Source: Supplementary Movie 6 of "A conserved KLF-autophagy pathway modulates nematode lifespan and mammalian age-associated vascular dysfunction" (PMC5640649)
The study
The authors remove or overexpress Kruppel-like transcription factor (klf) genes in C. elegans and measure lifespan, autophagy and several features of ageing, including movement.

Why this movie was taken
It is one of six movies of single worms, wild-type N2 or klf-3 overexpressing, aged 1, 5 or 9 days. This one is a klf-3 overexpressing worm (klf-3 genomic DNA under about 2.5 kb of its own putative promoter) aged 9 days. The worm was picked onto a fresh NGM agar plate without bacteria and filmed through a stereomicroscope by an automated tracker with a digital motion system, so the field of view may shift during the recording. Single greyscale panel; no fluorescence is shown. The methods state recording at 2 Hz for 2 min, with the first 30 s discarded; whether the file includes those 30 s is unclear. The file contains many repeated frames. No clock or scale bar.

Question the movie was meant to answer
How does a klf-3 overexpressing worm of this age move on a bare agar surface, and how much does it move over the recording?

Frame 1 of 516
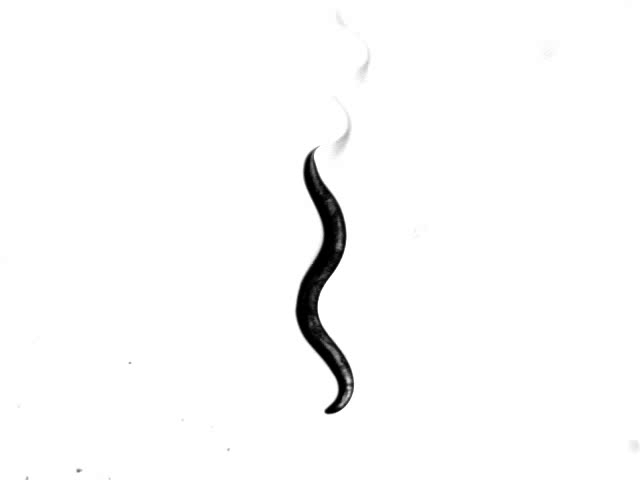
This nine-day-old adult *C. elegans* is poised in a crawling posture, its body bent into about one and a half smooth waves of alternating sign. The finely tapered end is the tail and the blunter end the head. A faint sinuous groove in the agar runs up to the tail, so the worm has probably just crawled forward along this line.

From other work, crawling depends on four longitudinal quadrants of body-wall muscle. Cholinergic motor neurons contract one side while GABAergic neurons relax the other, and stretch feedback passes each bend from head to tail. Pressurised body fluid and cuticle resist shortening, so contraction bends the body, and the agar's grip turns the backward-travelling wave into forward thrust.

In ageing wild-type worms, muscle and neuromuscular transmission decline and movement slows. This animal overexpresses klf-3, and the recording asks how well it still moves at day 9. Without bacteria, it has no food to dwell on, so roaming partly reflects motivation as well as motor capacity.

The even, full-depth bends show that the worm can hold a coordinated body wave, without obvious kinks or a limp tail. One still frame cannot show its speed or whether it is moving now.

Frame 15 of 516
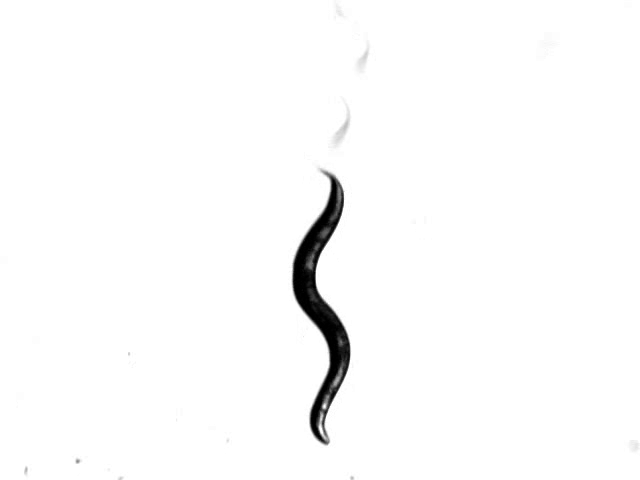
The worm is crawling forward, adding a new bend at the head while the oldest one runs off the tail. Its head swings out of its hook, straightens and curls the other way, and its body advances by roughly a tenth of its length. The existing bends pass toward the tail at nearly full depth, almost half a cycle in all. This suggests that head motor circuits still start bends and that body-wall muscle and motor neurons still relay them along the whole body at day 9.

Thrust is incomplete. The bends drift backward over the agar before the field shifts late in the interval, so the body slips on its wave and does not simply follow the path of its own head. The bends in the groove are also closer together than those of the body, as slipping would produce. Poor grip on this surface could explain the slip, so it need not reflect muscle ageing.

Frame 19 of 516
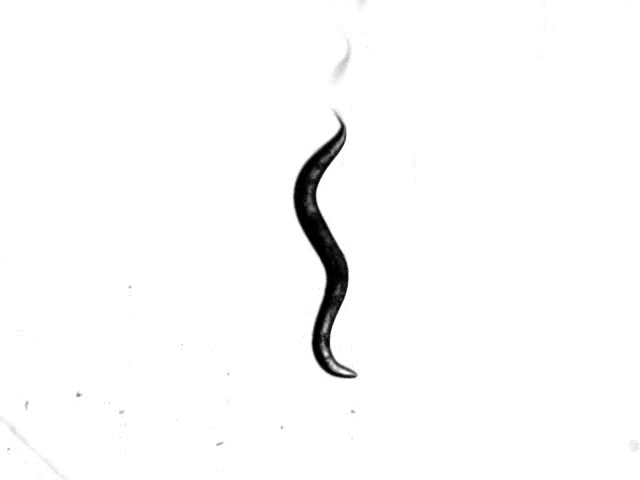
The worm is still crawling forward, now deepening the bend it had just begun at its head. The head tip keeps swinging to the same side until the head lies almost across the body axis, and the swing slows towards the end of the interval as if nearing its limit. Head and neck muscles on the inner side of the curve are probably contracting while the opposite side relaxes; the movie does not show muscle activity. Because the tip moves mainly sideways, it gains almost no forward ground even though the tail advances by a few per cent of body length.

Measured against specks on the agar, the mid-body bends slide backward by about as much as the tail moves forward. The slipping noted earlier therefore continues, with roughly half of the wave's travel becoming progress.

This head bend could be an ordinary large undulation or the start of a turn. If it is an undulation, the head should swing back; if it is steering, the path will curve.

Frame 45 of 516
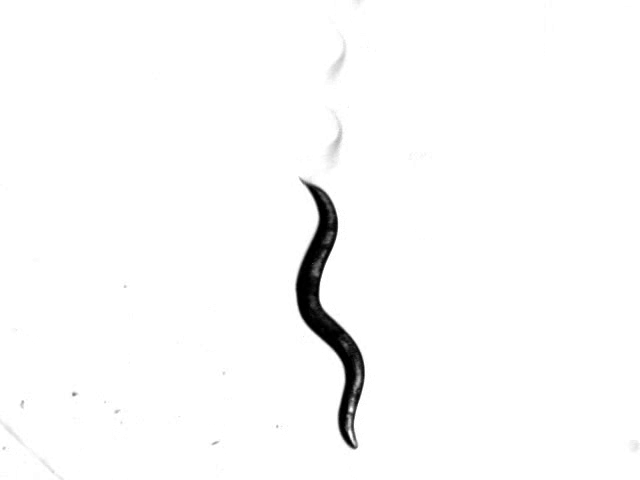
The worm completes most of another crawling cycle and keeps going forward, gaining about a fifth of a body length. The deep head bend proves to be an ordinary undulation: the head briefly swings further, reverses, crosses to the opposite side, and is swinging back by the end. Its course stays nearly straight, so this was not a turn. The prompt reversals suggest that head motor circuits still alternate contraction between opposing muscles; in other work, stretch feedback contributes to this switching.

The oldest bend leaves at the tail, while the head's former deep bend moves into mid-body and keeps its depth, so the wave is passed on without obvious fading. Against the agar, the bends still slide back almost as far as the body advances. The tail uncovers a second crescent groove, spaced from the first by only about half the body's wavelength. That matches the estimate that roughly half of the wave's travel becomes progress, and makes the slip look steady over successive cycles.

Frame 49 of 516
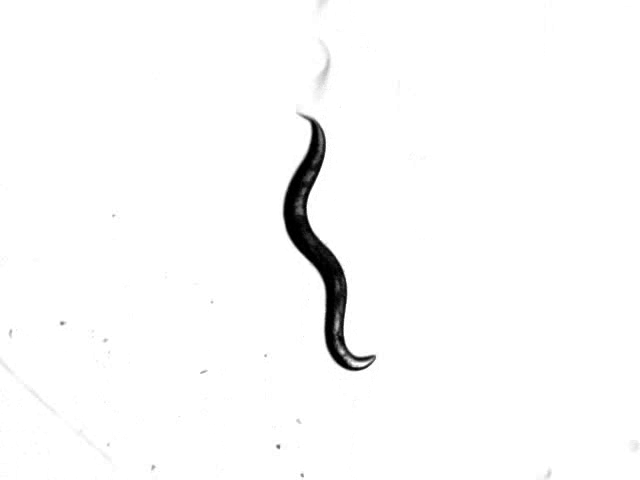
The worm keeps crawling forward, but this short stretch is mostly head bending rather than progress. The head swings quickly across the body axis, then slows, ending as a hook whose tip points slightly back along the body. Muscles on the hook's inner side are probably shortening while the opposing ones relax. The tip actually loses ground as it curls, and the tail gains only about two per cent of body length.

This is the same side as the deep bend seen one undulation earlier, about 30 frames before, with a similar slowing near its limit, so the head oscillator appears to be repeating its cycle with little loss of amplitude. Without a clock, that interval cannot be turned into a reliable frequency.

Behind the head, the bends keep their order and shift toward the tail, most clearly in the front half of the body. Against the fixed grooves and specks they still slide backward, so slip continues. The hook is a little tighter than before, but only the next swing and the path can show whether it is steering.

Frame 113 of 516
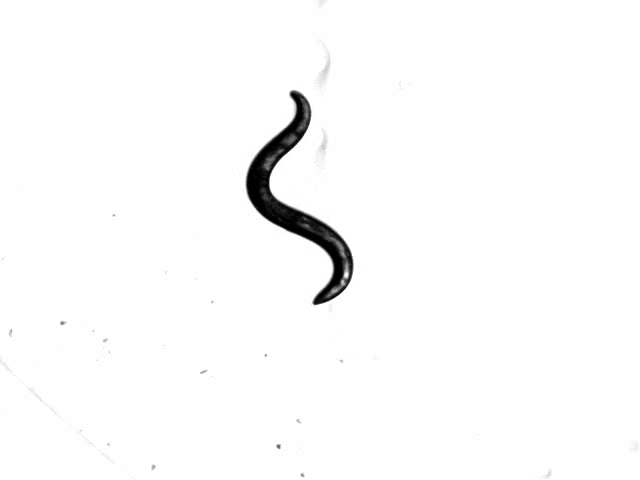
The worm switches from forward crawling to a reversal. First it unwinds its head hook, bends the other way and gains about a tenth to a fifth of a body length on its old course, so the hook was another ordinary undulation. It then stalls briefly with its head bent. Next the tail swings out of the old track and curls deeply, and bends travel from tail to head while the animal backs up, ending behind where this interval began.

In other work, this switch occurs when command interneurons such as AVA take over from AVB, recruiting A-type instead of B-type motor neurons. The deep tail bends suggest that posterior muscle still contracts strongly at day 9. No trigger is visible; spontaneous reversals are common in worms searching without food.

The bends slide headward over the agar as the body retreats, so slip occurs in both directions, which fits poor surface grip. The reversal also means net displacement will understate how much this worm moves.

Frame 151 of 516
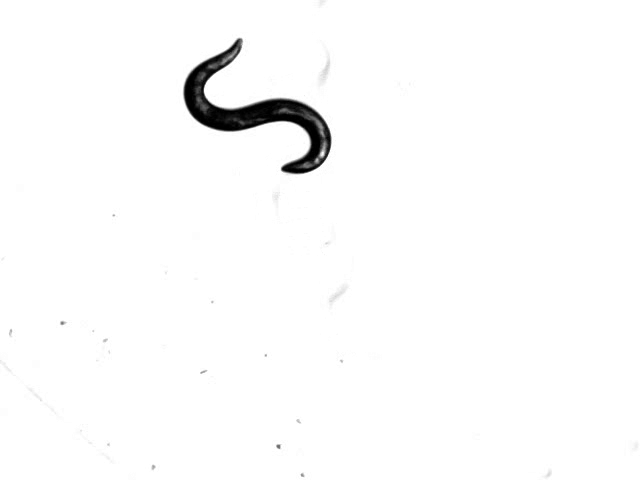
The worm keeps travelling tail-first, so the reversal is now a sustained run. The leading tail curls deeply to one side, recurves into a tight hook, then straightens. Each bend passes toward the trailing head, and the body gains roughly a third of its length. Posterior muscles are probably still alternating strongly, as expected if A-type motor neurons remain engaged.

The deep tail bends carry the worm diagonally off its old track, which a straight retrace would not do. In other work, long reversals often precede a sharp reorienting turn [PMC3614513], but none is visible yet.

Against the agar, the bends slip by only about a tenth of a body length, so more of the wave becomes progress than during forward crawling. The posterior bends are also much more sharply curved than they were then. Better local traction or deeper bending could both explain the gain in thrust, and either way weak muscle is a poor explanation for the earlier slipping.

The tail's thin whip is not distinct while it leads, so this end can look head-like; the paler, blunter head can be followed without a break from the forward run and is the trailing end.

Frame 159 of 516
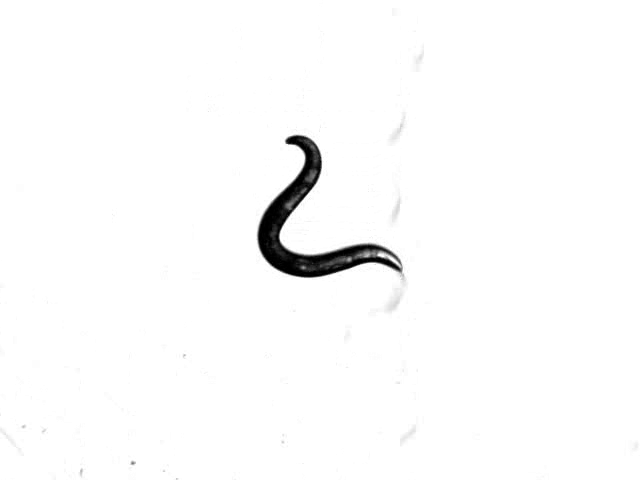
The worm keeps backing up, and its body slides about a fifth of its length along its own curve with almost no slip. Against fixed grooves and specks, the deep mid-body bend stays on nearly the same patch of agar while the body slides through it. The trailing head straightens out of its hook along its former curve, exposing a fresh crescent groove. The waves reach the head without losing grip, so the muscles can produce efficient thrust at day 9. This further supports variable traction, or its dependence on bend depth, rather than weakness as the cause of the earlier slip.

The leading tail tip starts a new bend opposite to the one behind and deepens it into a sharp hook, probably as contraction switches sides there under continued A-type motor drive. The paler, tapering head still trails. The long reversal therefore continues, and no turn has begun.

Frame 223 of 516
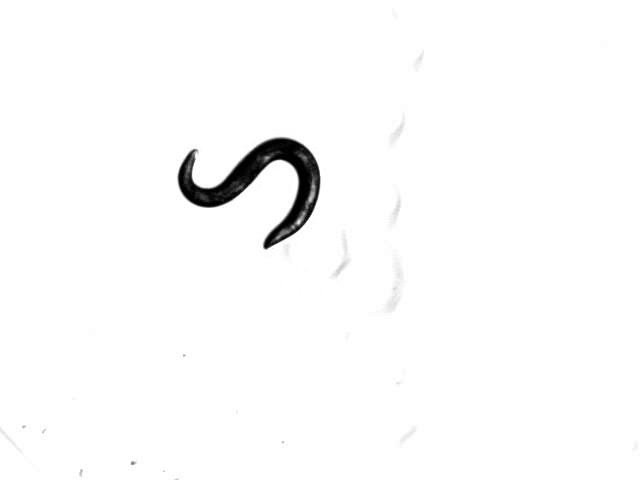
The worm interrupts its long reversal with an aborted turn. It first backs a little farther while its head curls tightly inward. Travel then switches to forward: the head meets mid-body and closes a loop, while the tail straightens and is drawn in behind it by about a sixth of a body length. After a short hold the worm backs out again, the loop opens, and the body slides out around its lower bend, which stays nearly fixed on the agar, leaving a fresh groove. By the end it has resumed the earlier tail-first run.

So tight a coil implies strong one-sided contraction of head and neck muscle with the opposite muscles relaxed. This is how an omega turn starts; in other work, such turns often follow long reversals, with the head sliding along the body's ventral side as forward movement restarts [PMC3614513]. Here the head does not get past the body. Renewed backing drive could have cancelled the turn, since activating AVA during a turn can make worms abort it and reverse [PMC10617738]; contact of the nose with the body might also have prompted the retreat. The movie shows neither cause.

The day-9 worm thus still switches direction twice in quick succession and restarts with good grip.

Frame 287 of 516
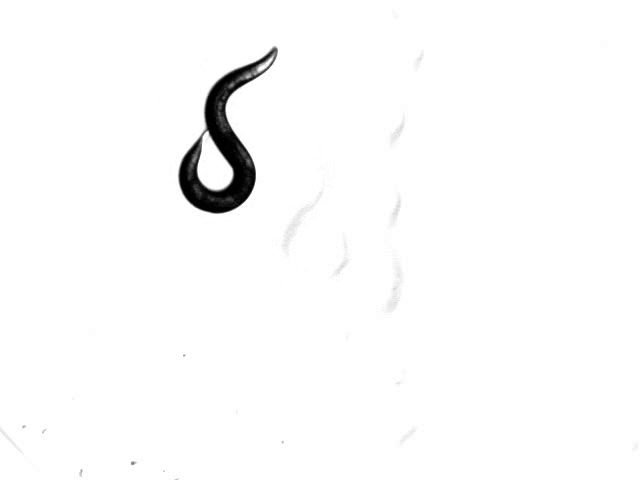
The worm backs up a little more, then makes a sharp omega-like turn and sets off forward in a new direction. The trailing head first draws back along its groove, then curls inward until it touches the body. It slides along the facing flank of the posterior body, passes the tail tip and emerges beyond it, while the tail is drawn down into the loop. The tail now shows a hair-thin whip, and the emerging head is blunter with a pale front section.

The head bends to the same side as in the aborted coil, and as deeply, but this time the worm holds forward drive long enough for the head to clear the body. The front now points almost opposite to the direction of the first forward run.

In other work, long reversals end this way when AVA-driven backing gives way to forward drive, with turning neurons such as SMD and RIV helping to produce a deep, usually ventral bend along which the head slides [PMC3614513]. The repeated choice of one side fits that bias, but no vulva is visible to confirm it. Head and body muscles can thus still hold a very deep bend and release it into coordinated forward movement at day 9, reorienting this foodless animal.

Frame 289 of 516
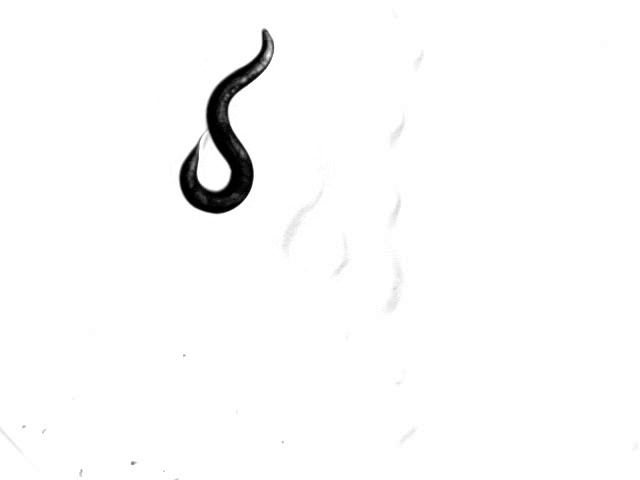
The worm continues forward out of its omega turn, and its head now starts the next undulation. The tip advances by roughly a twentieth of body length while swinging across to bend opposite to the neck curve behind it. This new bend is on the same side as the deep turning loop but much shallower so far, suggesting that the head circuit has gone from a one-sided turn back to ordinary alternation. Head muscles on the inner side are probably contracting as their opponents relax.

The loop and neck bend stay almost fixed on the agar while the body threads through them. The tapering tail draws slightly farther along the loop and leaves a faint curved mark inside it. Slip is therefore low, and even this tightly curved posterior follows the path set by the front. The loop has not yet opened, so the final heading is still unsettled.

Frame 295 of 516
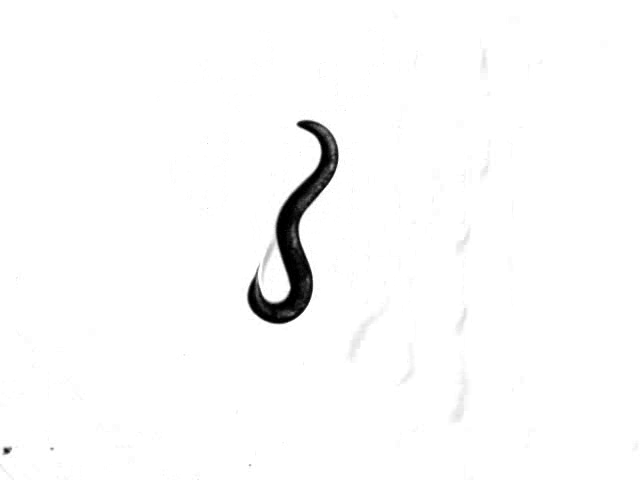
The worm continues forward and deepens the head bend it had just begun, on the same side as its omega loop. The head tip sweeps about a tenth of body length across its line of travel, ending as a hook pointing sideways. Head and neck muscles on the inner side are probably contracting while their opponents relax. As in earlier cycles, this swing gains little forward ground, so it looks like ordinary undulation, though more steering toward the turn's side is possible until the head swings back.

Measured against the old grooves, the neck bend and the bottom of the loop stay nearly fixed while the tail draws in by about a twentieth of body length, uncovering more of its track. Slip therefore remains low. The loop narrows slightly but has not opened: the posterior is being drawn along the curve made by the front, rather than unbending all at once. This fits bends being passed backward through the body, although the final heading is still unsettled.

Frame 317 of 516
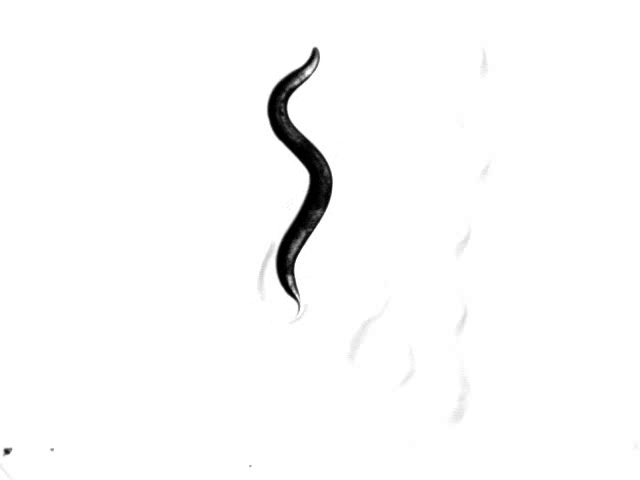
The worm completes its exit from the omega turn and returns to regular forward crawling. Its head hook deepens slightly, then swings to the opposite side, peaks and starts back, so this was ordinary undulation rather than continued steering. The motor circuits again appear to be alternating contraction between opposing head muscles. The head gains about a quarter of a body length, and the body now holds moderate bends of alternating sign along a fairly straight course. That course runs roughly parallel to the grooves of the first forward run but in the opposite direction, so the reversal and turn have reoriented the animal by close to half a circle.

The loop disappears mainly because the tail is pulled round its lower end, although the posterior also skids inward at the finish. Against the grooves, the front and middle bends slide backward by about a tenth of a body length, so slip returns as the loop is drawn out. A tight loop may have anchored the body better than shallow waves do; local agar grip could also explain this.

The whip-like tail, now fully exposed, trails behind the pale, blunter head.

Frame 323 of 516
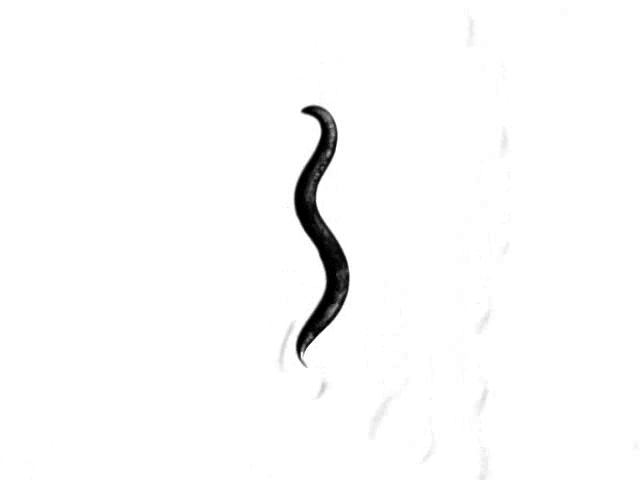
The worm keeps crawling forward on its new course, and its head circuits complete another half-swing. The head straightens, crosses the body axis and curls back toward the side of the omega turn, quickly at first and then more slowly as it nears a sideways-pointing hook. Since the last such hook was followed by a swing the other way, this is probably ordinary alternation between opposing head muscles rather than renewed turning.

Measured against the old grooves, the tail advances by a little under a tenth of body length and leaves another crescent mark, while the bends slip back by about half that distance. Roughly two-thirds of the wave's travel therefore becomes progress, better than in the early run, although grip still varies. The bends keep their order as they pass tailward, but those in the front and middle are slightly shallower than before. That could be the posture relaxing after the tight turn; one interval cannot establish muscle fatigue.

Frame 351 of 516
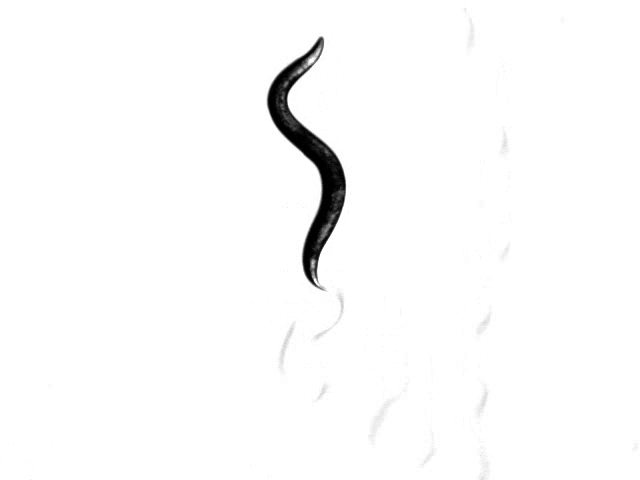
The worm completes its head swing and keeps crawling forward on nearly the same heading, gaining about a quarter of a body length. The hook toward the omega-turn side first deepens, then opens; the head reaches across, briefly straightens, curls firmly to the opposite side and is unwinding by the end. This confirms ordinary alternation between opposing head muscles rather than renewed turning.

The bends pass tailward in order. The new front bend is clearly deeper than the ones it follows, while the shallow bend from the anterior body is now in the posterior and still shallow. Depth therefore seems to be set largely at the front and relayed backward, and the recovery argues against the fatigue considered in the last note.

Measured against the old grooves, the bends slip back while the tail advances, so a little over half of the wave's travel becomes progress. The tail threads along its curve, leaving a fresh crescent track. Slip persists even with deep front bends, so local agar grip may matter as much as bend depth.

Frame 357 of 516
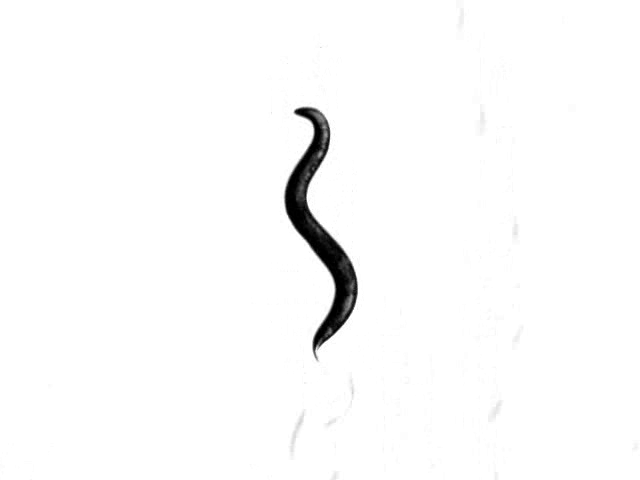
The worm keeps crawling forward, and its head circuits make another half-swing. The head finishes unwinding, crosses the body axis and curls toward the omega-turn side into a hook, changing little at the very end as though near its limit. Inner-side head muscles are probably contracting as their opponents relax. The side has alternated again, as expected for ordinary undulation, though the return swing is not yet visible.

Against the old crescent grooves, the head and tail each gain about five per cent of body length, while the front and middle bends slip back by a little less. Somewhat over half of the wave's travel thus becomes progress, close to the previous interval.

The tail straightens out of its curl as the last bend runs off it. The next bend, entering the posterior, now looks more sharply curved than it did at mid-body. My suggestion that depth is set largely at the front was therefore too simple: local posterior muscle drive, or the body's narrowing, may also shape it.

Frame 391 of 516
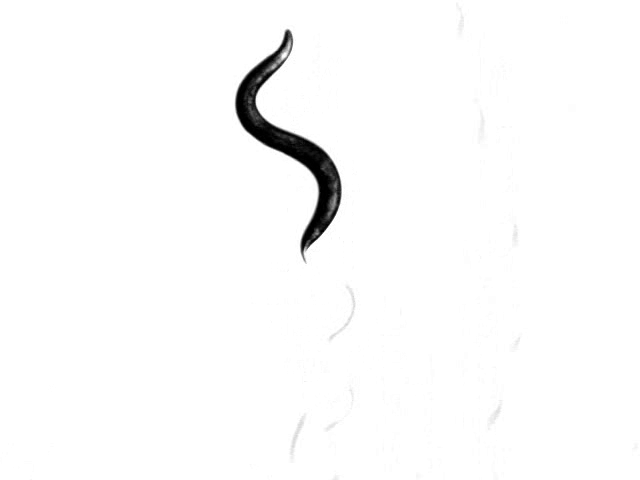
The worm crawls forward through most of another undulation, gaining nearly a third of its body length. Its head first reaches far sideways toward the omega-turn side with no forward gain, then reverses, advances, curls to the opposite side and is unwinding by the end. The return swing confirms ordinary alternation between opposing head muscles.

The head's deep bend passes into the posterior without fading, while the shallower mid-body bend stays modest until it leaves at the tail. This again favours depth being set largely at the front and relayed backward, although local muscle drive may still adjust it. The body wave is now visibly deeper than before, so there is no sign of fatigue; the long sideways reach also shifts the path slightly toward that side.

Slip continues, but roughly 60% of the wave's travel becomes progress. The tail's fresh crescent groove lies a little over half a body wavelength from the previous one, an independent match to that estimate.

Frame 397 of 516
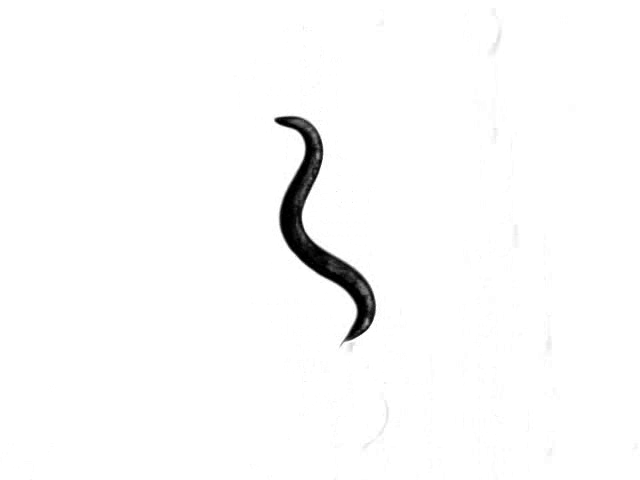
The worm keeps crawling forward as its head circuits make another half-swing. The head finishes straightening, crosses the body axis quickly and curls toward the omega-turn side, then slows and reaches sideways without tightening its hook much. Muscles on the inner side of the curve are probably contracting while their opponents relax. This is the expected side for ordinary alternation, though the return swing is not yet visible.

Measured against the old grooves, the body advances by about six per cent of its length, while the two main bends slip back by nearly as much. A little over half of the wave's travel thus becomes progress, much as in the previous cycles, so grip has not clearly changed.

The bend toward the omega-turn side flattens a little as it moves back from the front, while the posterior bend grows more sharply curved near the tail, as it did a cycle or so earlier. Depth is therefore not simply relayed unchanged; local muscle drive or the narrowing body probably reshapes it.

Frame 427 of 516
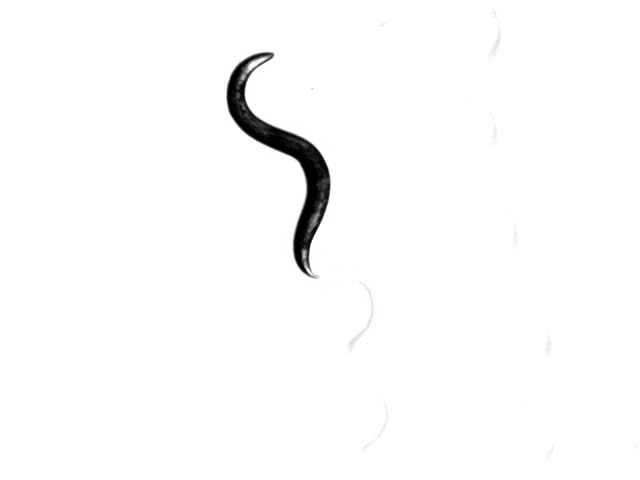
The worm keeps crawling forward, gaining a little over a quarter of a body length, and its head circuits make the expected return swing. The head first reaches farther toward the omega-turn side and slightly backward, then recurves, extends forward and curls into a broad, deep bend on the opposite side. Opposing head muscles therefore still appear to alternate, although the long reach carries the front of the path sideways toward the omega-turn side again.

The earlier front bend passes into mid-body at much the same depth, while the bend behind it tightens near the tail before mostly running off. That tightening supports local reshaping of the posterior wave, by muscle drive or the narrowing body.

Against the old grooves, the bends slip back a little over a third as far as the body advances, so roughly 70% of the wave's travel becomes progress. The fresh crescent groove lies about two-thirds of a body wavelength from the previous one, which agrees. This is the most effective stretch since regular crawling resumed, and it coincides with deep front bends, so bend depth may be aiding grip.

